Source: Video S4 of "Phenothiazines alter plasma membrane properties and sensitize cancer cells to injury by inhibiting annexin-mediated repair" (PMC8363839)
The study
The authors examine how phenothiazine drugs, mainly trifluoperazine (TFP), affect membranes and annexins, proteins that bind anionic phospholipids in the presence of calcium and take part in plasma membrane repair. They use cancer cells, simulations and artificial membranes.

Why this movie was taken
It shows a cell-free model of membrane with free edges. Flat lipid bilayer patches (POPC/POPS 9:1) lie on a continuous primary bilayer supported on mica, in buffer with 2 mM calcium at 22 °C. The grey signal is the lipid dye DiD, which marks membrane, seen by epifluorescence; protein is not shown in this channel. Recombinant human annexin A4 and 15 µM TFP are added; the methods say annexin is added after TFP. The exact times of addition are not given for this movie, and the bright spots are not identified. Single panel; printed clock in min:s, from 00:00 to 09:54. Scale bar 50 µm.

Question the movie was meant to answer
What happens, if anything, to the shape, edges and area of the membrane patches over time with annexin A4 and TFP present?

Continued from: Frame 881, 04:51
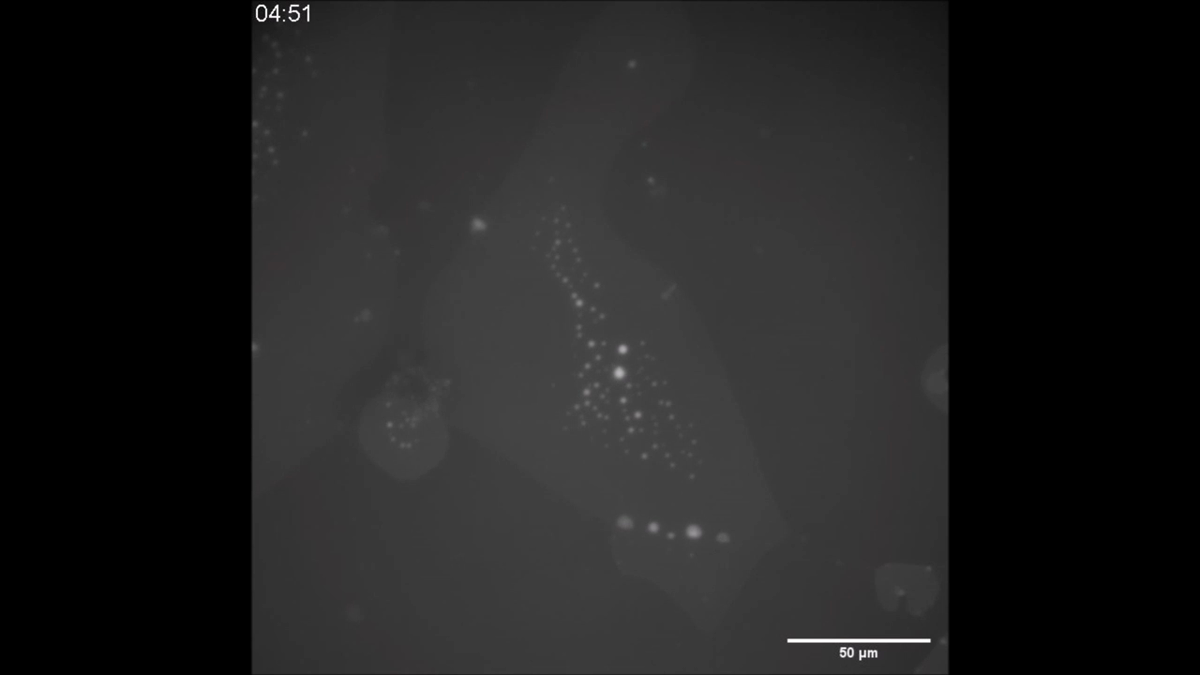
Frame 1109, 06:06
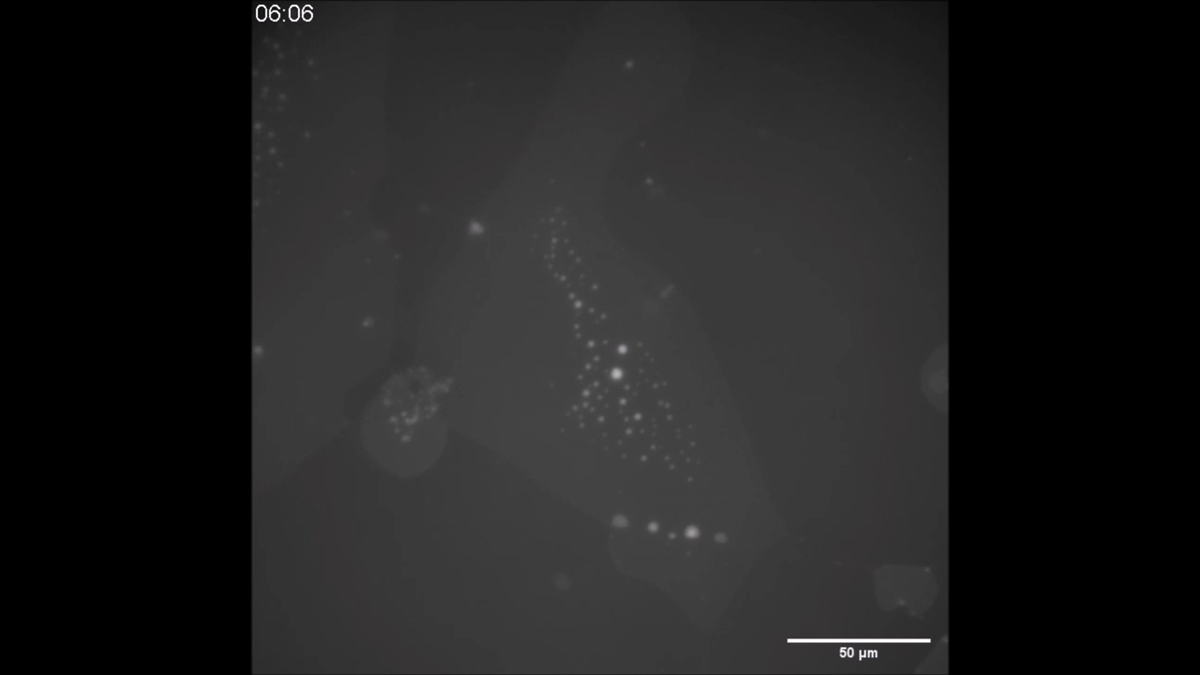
The small left patch is spreading and packing membrane into its hollow. DiD-rich material around the hollow and along its right arm strengthens until, by 06:06, it forms a clumped mesh around a smaller dark centre. The lower spots keep moving inward, some join, and the outer border follows by about 1 µm. The patch's flat lower part shrinks slightly while its outline, mesh included, grows by roughly a tenth, so membrane is being moved into the hollow rather than lost. Annexin A4 bridging or bending membrane would explain clumps that stay irregular; TFP acting on the lipid remains possible.

The reversal of the earlier openings continues. The lower-right patch's knot moves about 3.5 µm back toward the border and its cleft largely closes, and the dark centre of the right-margin patch fills in. This strengthens the case that edge tension is healing them. The left neighbour's spots near the hollow slide 3-4 µm toward it, and the lower part of the main gap narrows from about 11 to 9 µm, while the central patch's right border creeps in by no more than 0.5 µm. Spots inside the central patch stay mostly separate, and no continuous edge roll appears.

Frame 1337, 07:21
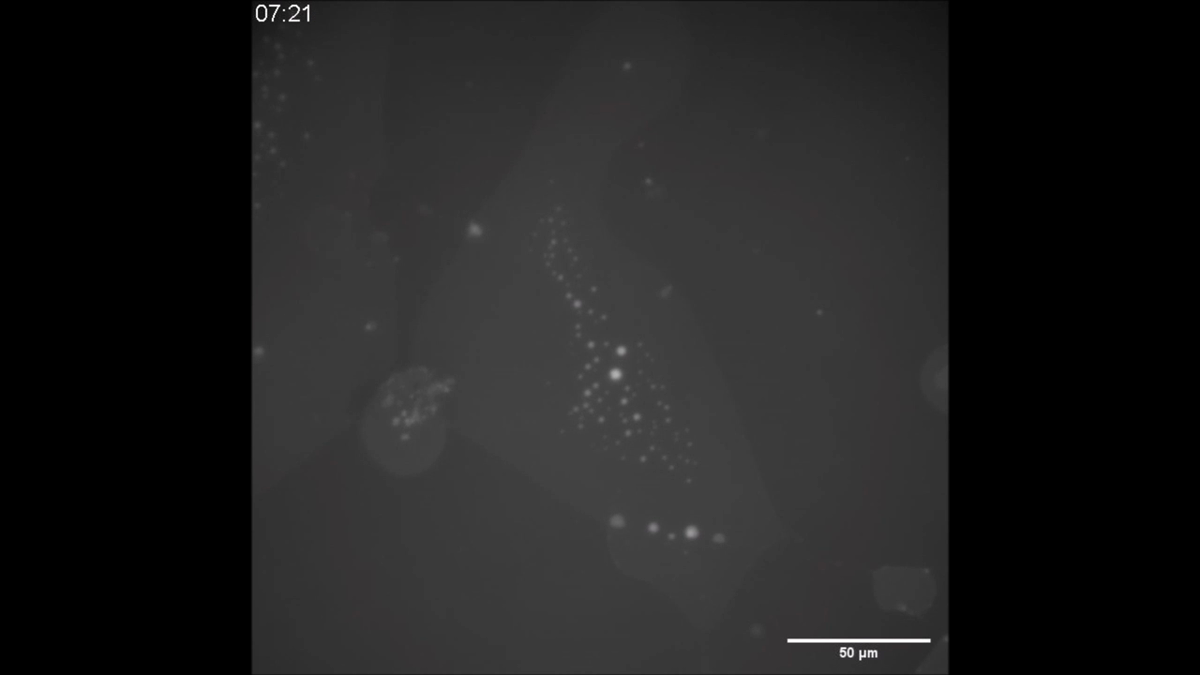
The small left patch keeps packing membrane into its hollow: the dark centre of the mesh fades as DiD-rich material fills it, and the lower spots crowd inward by about 1 µm into a tighter band. The left border pulls in by roughly another 1 µm. Persistent irregular clumps suit annexin A4 bridging folded membrane, though the protein remains unseen. Part of the hollow stays dark beside the patch, so filling is local, not a general recovery.

In the lower-right patch, the knot shifts roughly another 2 µm to the border, leaving little of the notch, as edge tension would do.

The left neighbour keeps sliding toward the hollow and gap: its spots move about 2 µm and the lower gap narrows to about 8 µm. The central patch's upper-left deposit does not approach the gap, so the narrowing comes mainly from the neighbour. Earlier retraction there is partly relaxing by renewed spreading.

A blurred body, probably a free vesicle, drifts past at about 0.8 µm/s, but the spots inside the patches do not follow. This argues against flow moving them and favours firmly attached structures. No edge roll forms.

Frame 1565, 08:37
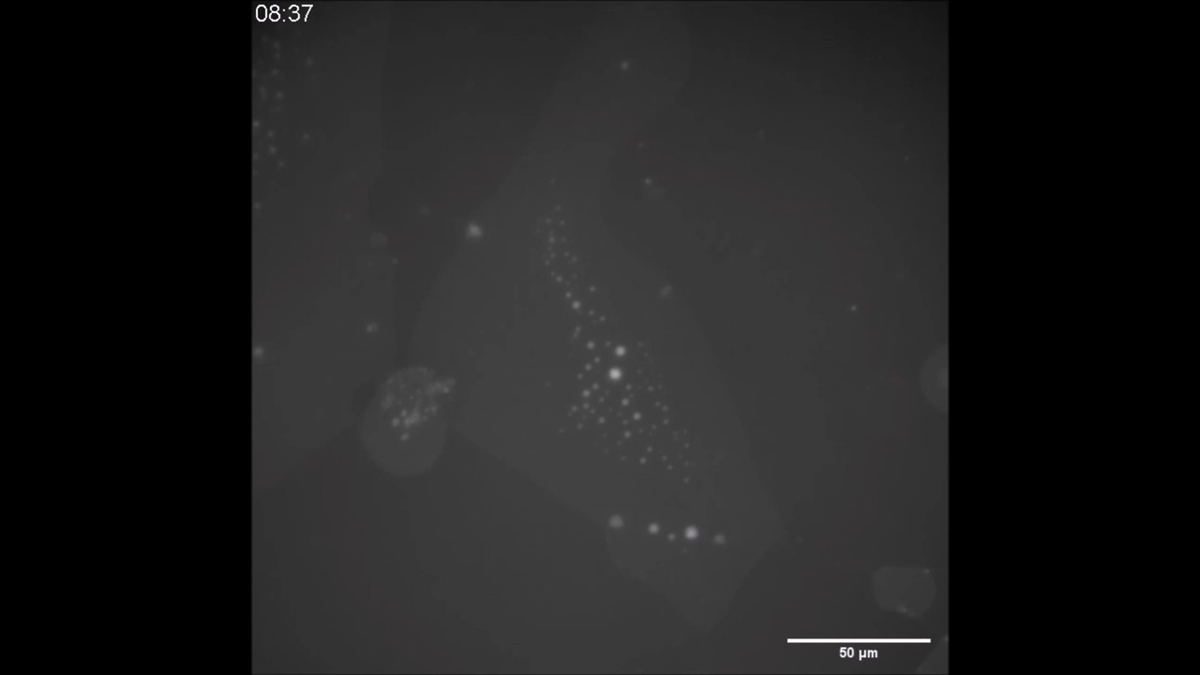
The membrane patches are close to a standstill. The two large spots in the central patch stay about 8 µm apart without fusing, and the gap to the left neighbour shows no clear further opening or closing. The renewed spreading I suggested earlier is therefore not continuing. Only spots on the central patch's lower right shift inward, by just under 1 µm, perhaps with slight retraction of that corner; the faint border makes this uncertain.

In the small left patch, the clumped mesh persists without rounding or spreading out again. Such stability would suit annexin A4 bridging folded membrane, but adhesion or TFP-altered lipid could also hold it. The cleft in the lower-right patch stays nearly closed.

A small DiD-rich body on the primary bilayer, outside the central patch, glides steadily away by about 12 µm (0.15 µm/s). It is probably a loosely attached vesicle carried by slow flow; the patches' own spots do not follow, so they must be held more firmly. Still no edge roll forms.

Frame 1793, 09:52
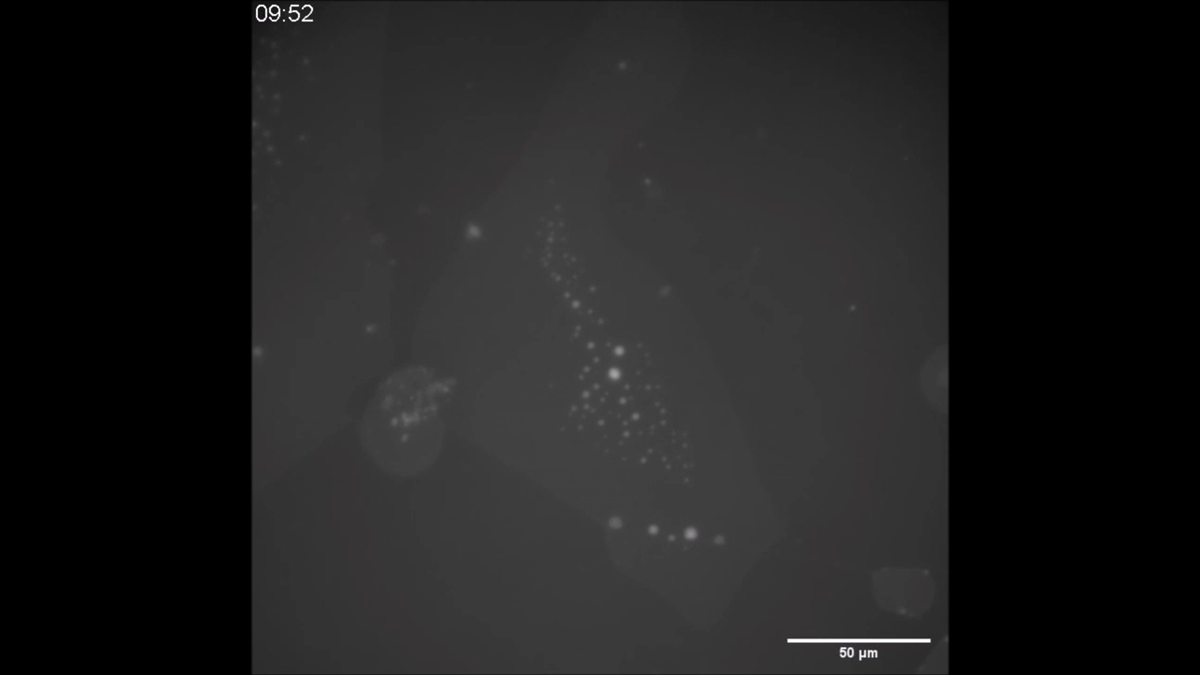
The membrane patches remain close to a standstill, so the system ends near a mechanical balance in which adhesion and pinning hold the free edges against any remaining pull. The central patch is still a broad flat sheet, and its two large spots remain about 8 µm apart and unfused. In the left neighbour, the upper spots creep about 1 µm away from the main gap while deposits beside the gap stay put, so slow sliding of that sheet may persist. The small left patch keeps its irregular clumps, with a few lower ones now more joined.

Over the whole movie, the central patch lost only about 6% of its measured area, nearly all within the first three minutes; the left neighbour's border and the small clefts then largely moved back, and only the small left patch piled up membrane strongly. No border developed a continuous roll. In the same study's annexin A4 movie without TFP, edges bead and then roll up most of a large patch within about 80 s, so TFP may be blunting that response. Weak or late annexin binding in this sample would look the same; a protein signal and a TFP-only control are still needed.

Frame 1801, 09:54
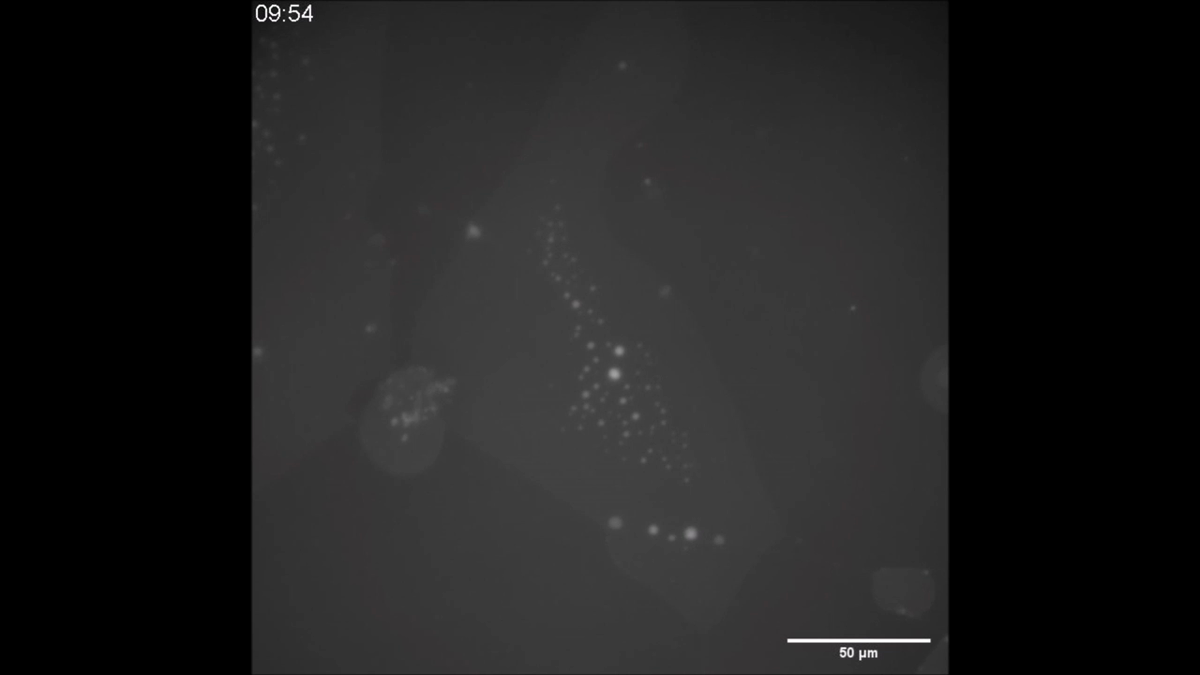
The membrane system did not visibly reorganise in these last two seconds. The central patch keeps its border, its two large DiD-rich spots stay apart and unfused, and the small left patch holds its irregular clumps without rounding or spreading. The nearly healed cleft in the lower-right patch and the gap to the left neighbour are also unchanged, and no free edge gathers a roll.

Two seconds is too short to show the slow creep of recent minutes, so this stillness neither strengthens nor weakens the idea that adhesion and pinning now balance the pull on the edges. The movie therefore closes with broad, flat patches that retracted a little, early on, and never rolled up. That fits TFP limiting annexin A4's edge bending, but the DiD signal shows only lipid, so poor annexin binding remains an alternative. The strong local crumpling in the left patch likewise has no assigned cause.

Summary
Fluid phosphatidylserine-containing patches model torn membrane. Their free edges can move when annexin A4 bending, edge tension or weakened adhesion overcomes adhesion and pinning, but DiD shows only lipid, so these forces are inferred. From 00:04 to 01:17, the central patch's middle row drew together from both ends: a thread below it retracted at about 1 µm/s until 00:34, and spots above merged into larger ones, as a beaded lipid tubule would. Edges moved between 00:26 and about 03:00: the gap to the left neighbour widened from about 6.5 to 13 µm, and the lower-left lobe pulled in by nearly 6 µm. A knot drawn inward opened a cleft in the lower-right patch from 01:18, and the right-margin patch opened a hole by 02:46. From about 04:00 to 07:21 this partly reversed: cleft and hole closed, and the left neighbour's border spread back about 3-5 µm, narrowing the lower gap to about 8 µm. The central patch's own edges recovered by only about 1 µm or less. Meanwhile the small left patch spread into its notch and gained clumps. Near standstill followed, until 09:54.

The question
The patches keep most of their area and never roll up. The central patch loses about 6% of its measured area by 03:32 and stays near that; at 09:54 it is still a broad, flat sheet. In the same study's annexin A4 movie without TFP, edges bead and roll up most of a large patch within about 80 s of onset. The comparison supports TFP blunting edge rolling, and a later review from the field states that TFP weakens annexin attachment and reduces annexin A4-driven curvature (PMC10701681). This movie alone cannot show it: annexin is unseen and weak or late binding would look the same. A brief, uniform brightening at 00:11 may mark reagent addition, but this is a guess. Bleaching and faint borders make late area changes uncertain.

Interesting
First, the retracting thread suggests that the spot rows are beaded tubules rather than separate blisters; two large spots then stayed about 8 µm apart, unfused. The retraction is clear, the identity uncertain; confocal imaging, with TFP alone, would test it.

Second, the hollow beside the small left patch and an oval beside the left neighbour look darker than the primary bilayer. They may be holes in it. The hollow is mostly covered by 07:21, leaving a dark crescent; the oval widens by about a quarter until 02:46, shrinks back and persists. The left patch's outline grows by about a fifth as it covers the hollow, so spreading accompanies crumpling. Atomic force microscopy could measure depth and layers.

Third, that patch's clumps never rounded, unlike the central patch's spots. Annexin A4 bridging could stiffen them; persistence is clear, the cause a guess. Labelled annexin, calcium chelation and DiD photobleaching recovery would test it.

